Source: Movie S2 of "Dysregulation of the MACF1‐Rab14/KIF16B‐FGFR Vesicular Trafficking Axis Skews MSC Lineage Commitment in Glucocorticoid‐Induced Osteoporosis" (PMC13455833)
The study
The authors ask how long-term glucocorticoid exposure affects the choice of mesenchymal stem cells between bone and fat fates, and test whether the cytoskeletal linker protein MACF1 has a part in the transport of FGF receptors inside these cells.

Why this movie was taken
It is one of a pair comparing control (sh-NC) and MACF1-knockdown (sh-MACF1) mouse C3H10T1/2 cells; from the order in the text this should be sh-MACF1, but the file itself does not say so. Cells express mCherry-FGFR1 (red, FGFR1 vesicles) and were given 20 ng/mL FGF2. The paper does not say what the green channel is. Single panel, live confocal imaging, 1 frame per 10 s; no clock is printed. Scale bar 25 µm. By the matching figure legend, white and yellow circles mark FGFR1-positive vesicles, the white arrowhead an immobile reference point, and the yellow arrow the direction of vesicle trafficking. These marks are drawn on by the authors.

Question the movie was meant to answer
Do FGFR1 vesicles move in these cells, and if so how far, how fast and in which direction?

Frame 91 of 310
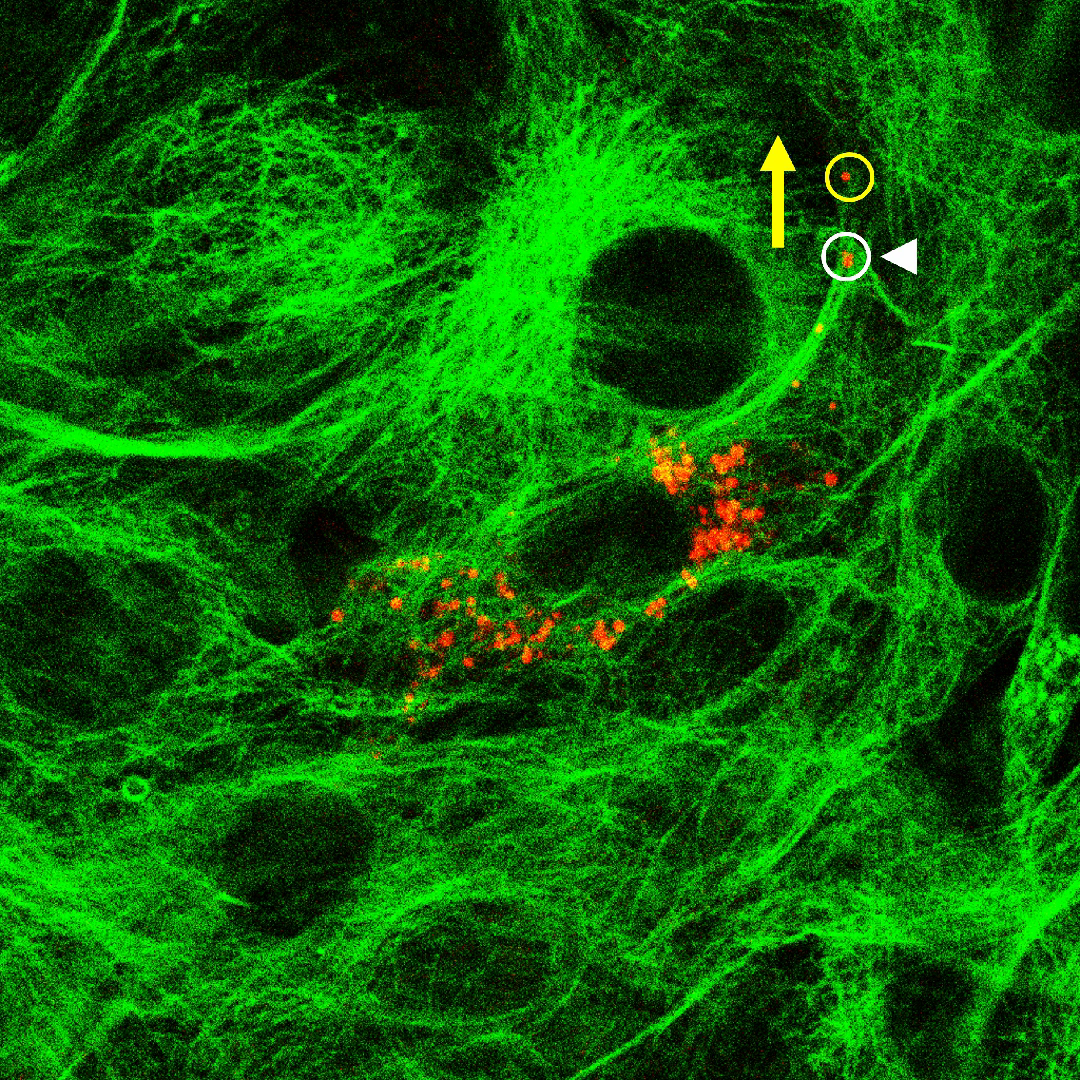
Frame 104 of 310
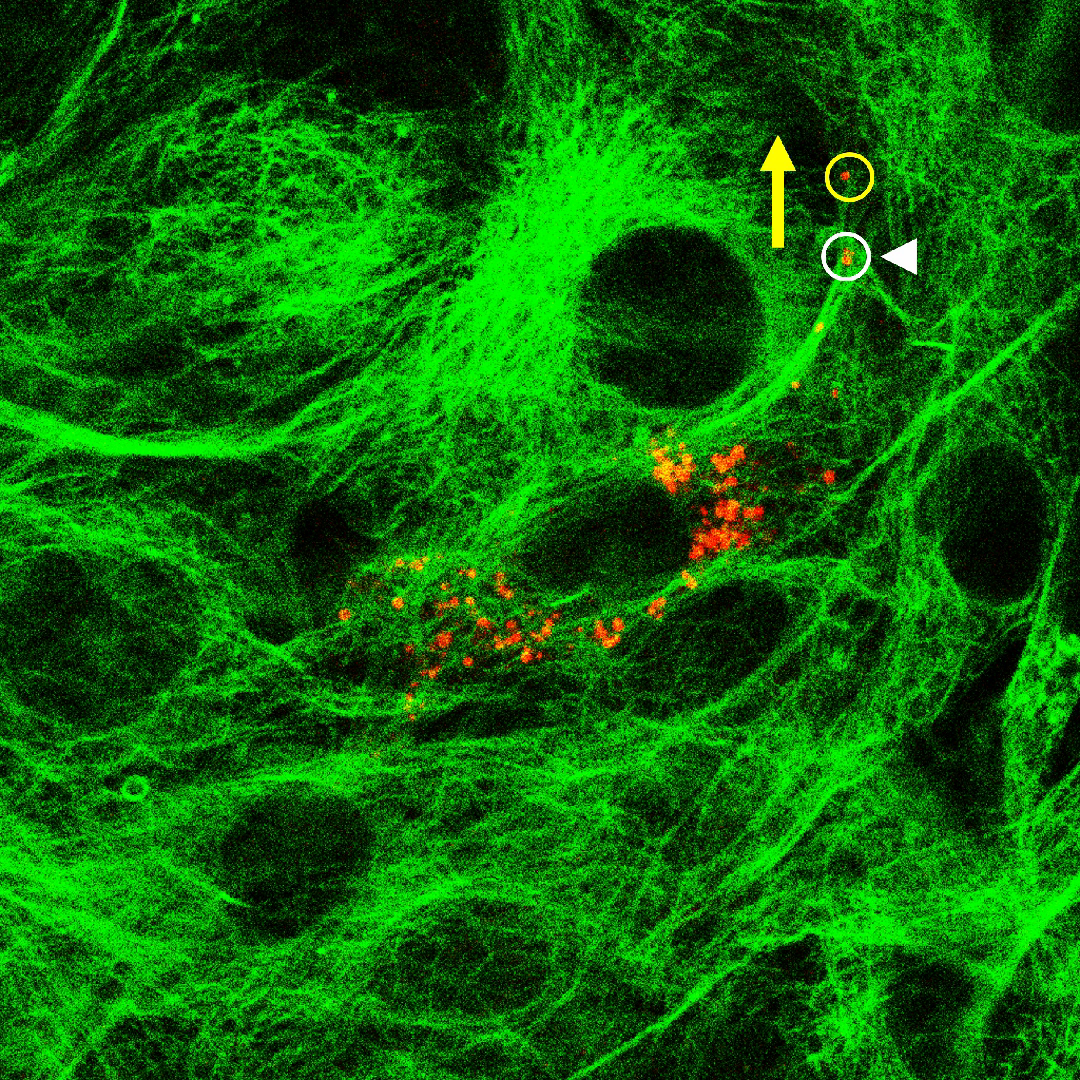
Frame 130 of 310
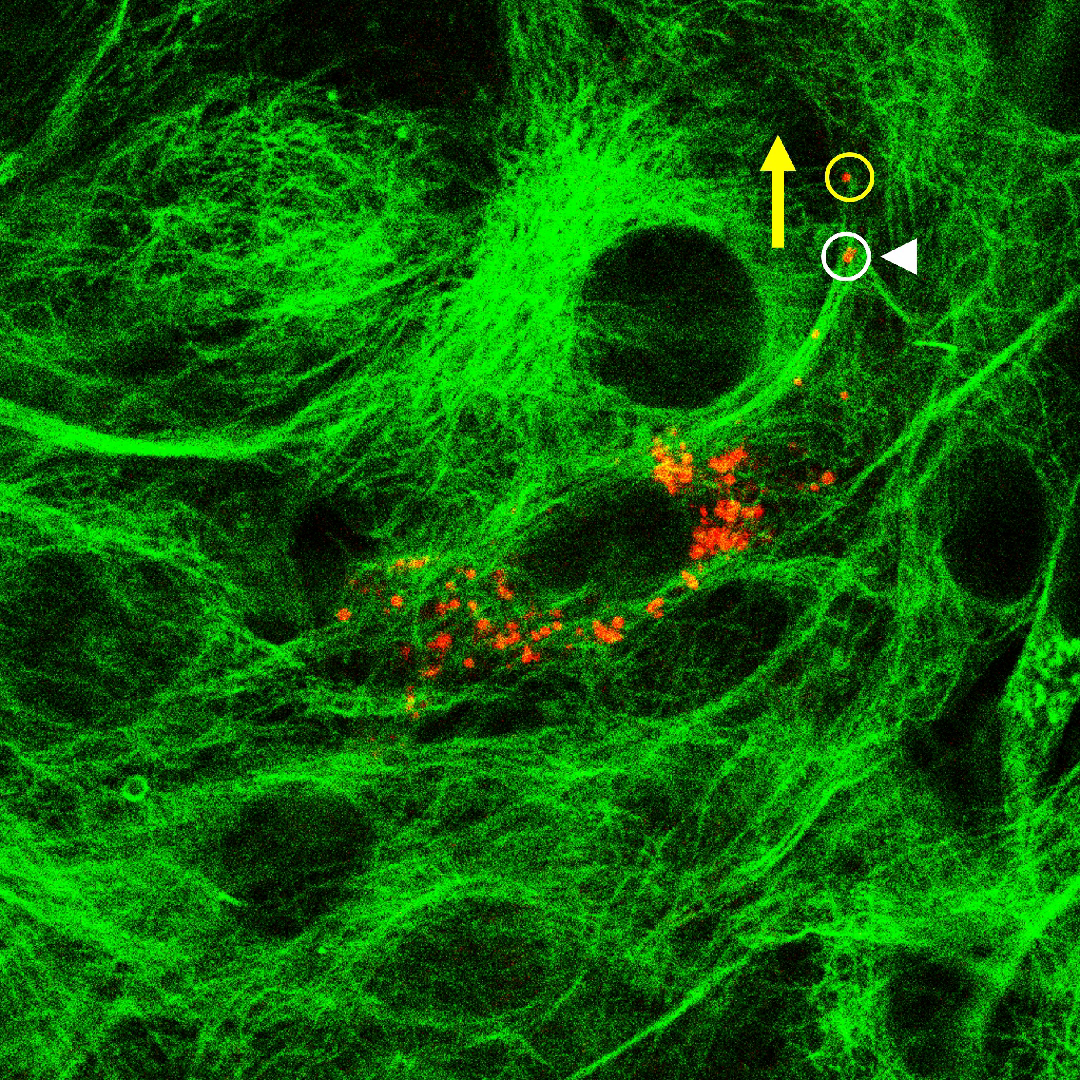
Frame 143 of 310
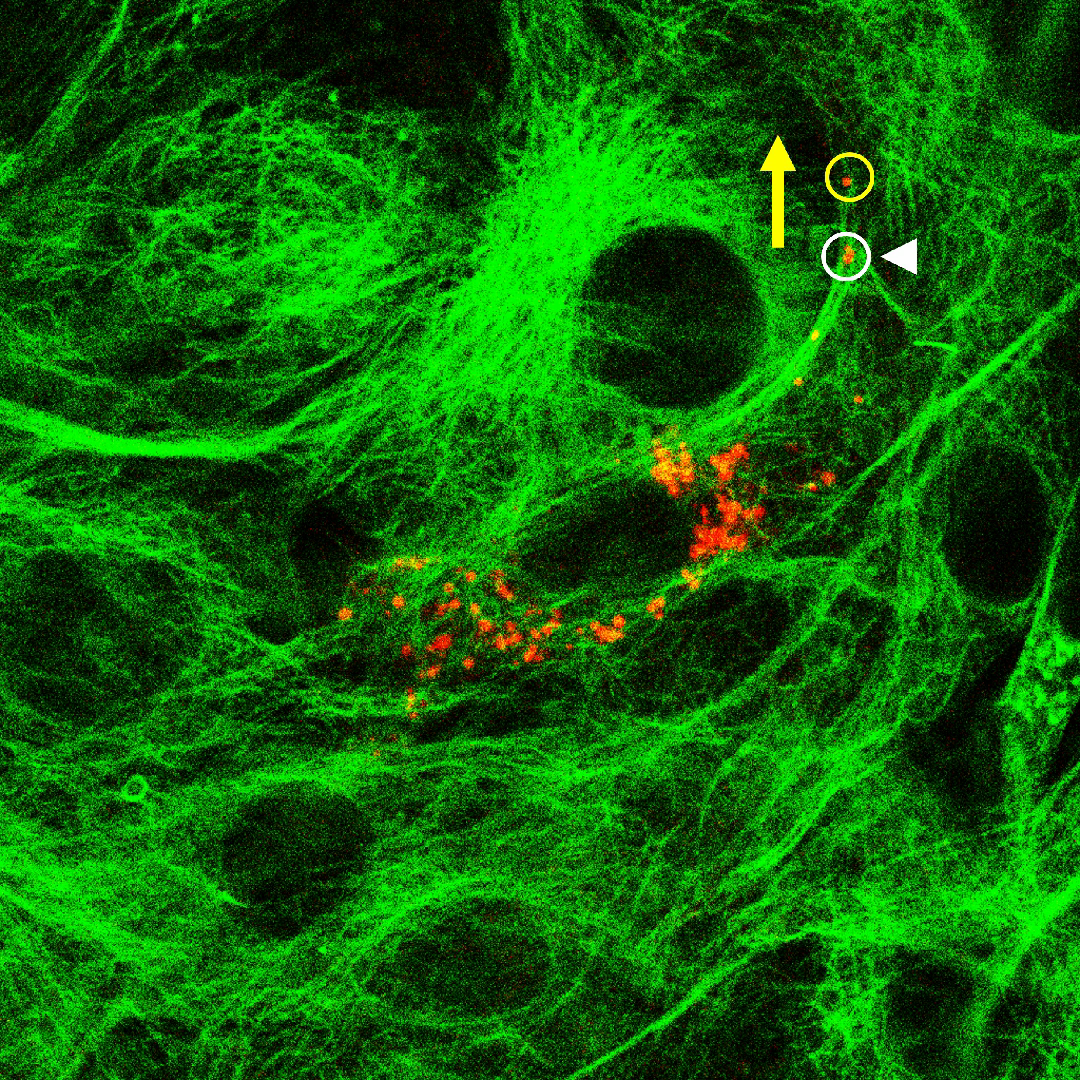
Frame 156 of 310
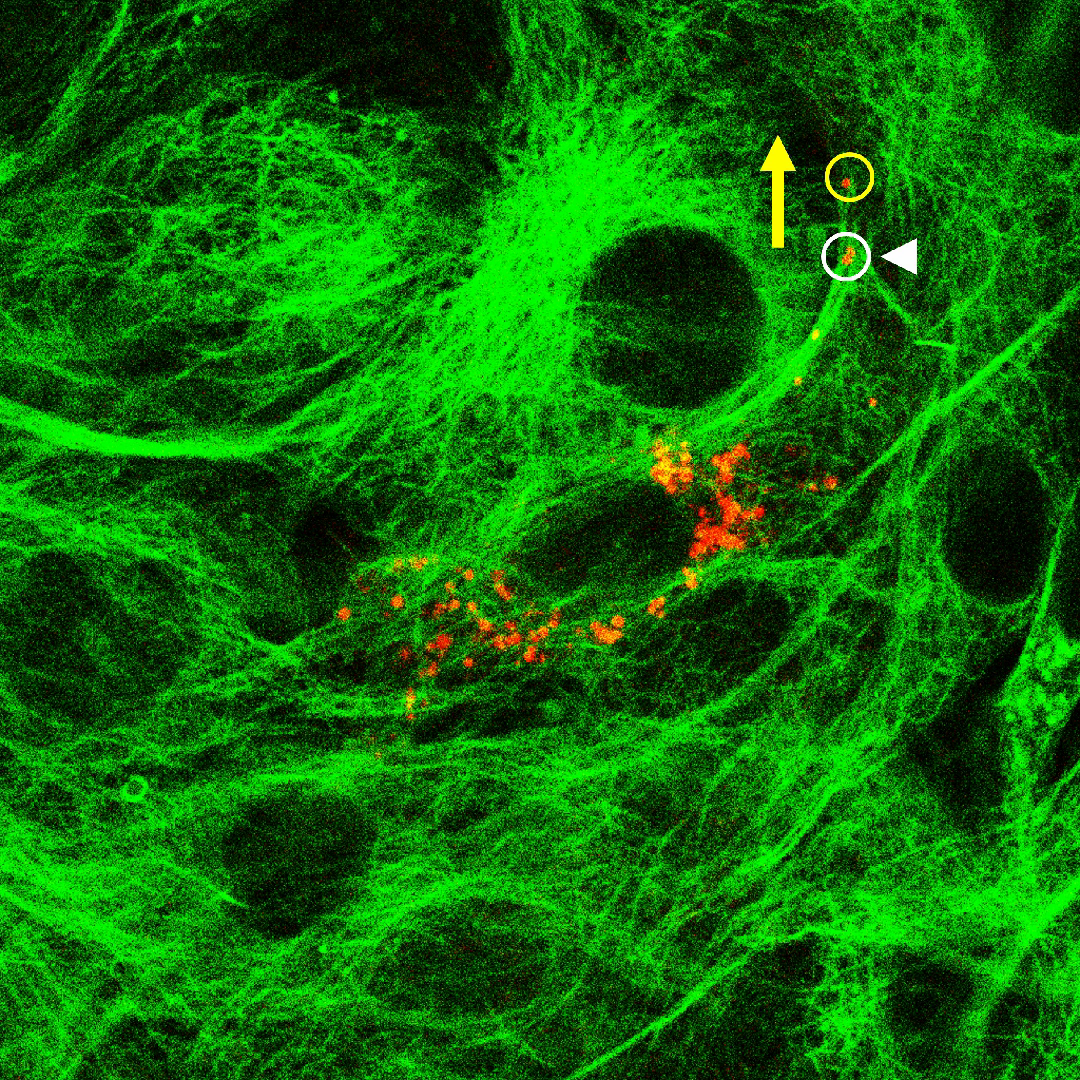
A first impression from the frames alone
Two FGFR1 vesicles on opposite sides of the reference seem to slip inward and recover together. Frames: from about 91 to 221-227 the tracked vesicle closes on the reference (about 7.9 to 6.3 µm in the notes) while the bundle vesicle moves inward. Both then ease back outward by 234-273, with their innermost positions near the same time. Inference: if a strand links them, a shared elastic pull or filament sliding could move both, with no need for separate motors on each vesicle. This would weaken the motor reading of both tracks. The neighbour on the bundle moves the other way, so the coupling would be limited to part of the bundle. There is only one such cycle, so coincidence is possible.

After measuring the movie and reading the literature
Two vesicles dip together once, probably by coincidence
In one cell, one pair of receptor-carrying vesicles drifts inward and partly back together once, but their steps match no better than chance, the marker vesicle between them is not carried along, and similar pairs are common, so a shared pull is not supported, although a weak link cannot be ruled out.

First, the limits. The decisive tests, marking the filaments, cutting the strand and measuring depth, cannot be done with this file, and no figure of the paper could be opened. The claim rests on one pair of vesicles, one cycle and 12 distinct images in one cell.

What is seen. Two FGFR1 vesicles sit on either side of the authors' 'immobile' reference, where a thick green bundle thins into strands that do continue to the outer vesicle. From frame 91 to 233 the outer vesicle comes inward, from 7.89 to 6.36 µm from the reference, and the bundle vesicle slides inward, from 7.05 to 9.37 µm. Both then partly return, and both turn in the same image. Local drift is far smaller. The first reader's description is right.

What it means. A strand that tightly carried both should move them alike, in step, along with whatever lies between. The bundle vesicle moves 1.7 times as far and jumps while the outer one glides. The reference vesicle between them is not carried, although part of its apparent motion may be a change of shape. Step correlation is 0.35, p=0.30. Eleven steps would usually reveal tight coupling (power 0.83 at r=0.75) but not loose coupling (0.38 at r=0.5). Among 1,225 pairs of mobile puncta in the same images, 249 share a turning extreme and 86 match the slow trend as closely. At similar separation it is 10 of 300, which makes this pair somewhat unusual but not after choosing it by eye. Mobile pairs in S1, S3 and S4 show no excess coupling either. I judge coincidence of two slow tracks most likely. Loose sliding of one filament remains possible; its cause, like any motor, is untested.

Against my reading: the slow trends correlate at 0.86, 8 of 11 steps agree in sign, the level match relative to the reference has p=0.018, and the neighbour's opposition, strong over the whole movie, is weak in this window.

A caution on the movie. It has 17 distinct images, one shown twice under shifted marks. In both channels the opening image belongs next to the last. S3 shows the same pattern and S1 appears more disordered, in 3 of 4 FGFR1 movies; the test returns S4 in its displayed order. The window is internally in sequence, but its time direction is unproven.

The paper. Passages read describe confined motion after MACF1 knockdown and no paired motion; the supplement has no imaging content. Cargo moving with microtubules is an established idea, and independent reversal with KIF16B and dynein is known in vitro.

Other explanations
1) Sliding of one filament within the bundle, loosely carrying both vesicles (about 12%). FOR: continuous strand, same image of turning, level r 0.86. AGAINST: unequal ranges, no step match, R not carried. Single filaments are not resolved. 2) Elastic pull on the whole strand (about 4%). AGAINST: the junction stays within 0.1 µm, the neighbouring branch drifts outward rather than inward, R does not follow. 3) Stage or focus drift (about 2%). AGAINST: local drift is too small; the largest patch drift (0.4 µm) is in the opposite direction; focus was not measured separately. 4) Common signal or retraction acting on many vesicles (about 5%). AGAINST: median step r 0.03 among 1,225 mobile pairs. 5) Sequence artefact (about 2%): the misplaced first image creates large false steps (B 2.3 µm) but lies outside the claimed window; it makes B-N step r -0.77 (p=0.003) as shown against -0.40 (p=0.14) without it.

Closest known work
Nearest opened: PMC13015778 (passages), a review and hypothesis of organelles co-migrating with moving microtubules by sliding, gliding or actin-microtubule crosslinking. Same: cargo moved by its track. Differs: centred on nuclei; here no track movement is seen. Left as new: only an unproven single case with two vesicles. It cites Kulic et al. 2008 PNAS on microtubule movement in bidirectional organelle transport, the closest by title; not openable. PMC10662051 (passages): vesicles with dynein and KIF16B run, pause and reverse without regulators, in vitro; same: independent reversal. PMC6125338 (abstract opening only): myosin-II affects local vesicle fluctuations in fibroblasts; paired motion not checked.

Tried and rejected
First automatic track of T locked onto the drawn yellow circle; all T statistics from that run discarded and redone with seeded tracking. The first null mixed static with moving puncta, so it was replaced by a mobile-only null in the claimed window. My first draft said the junction branch stayed still; the branch patch in fact drifts about 0.4 µm outward, corrected here. Bleaching as an arrow of time: red is not monotonic in this movie, so direction stays open. Lagged correlation: lag 2 peak (0.38-0.58) among five lags, not predicted, not used, but reported. The positive control (the same vesicle re-measured, r=1.00) checks tracking only; sensitivity comes from the power simulation.

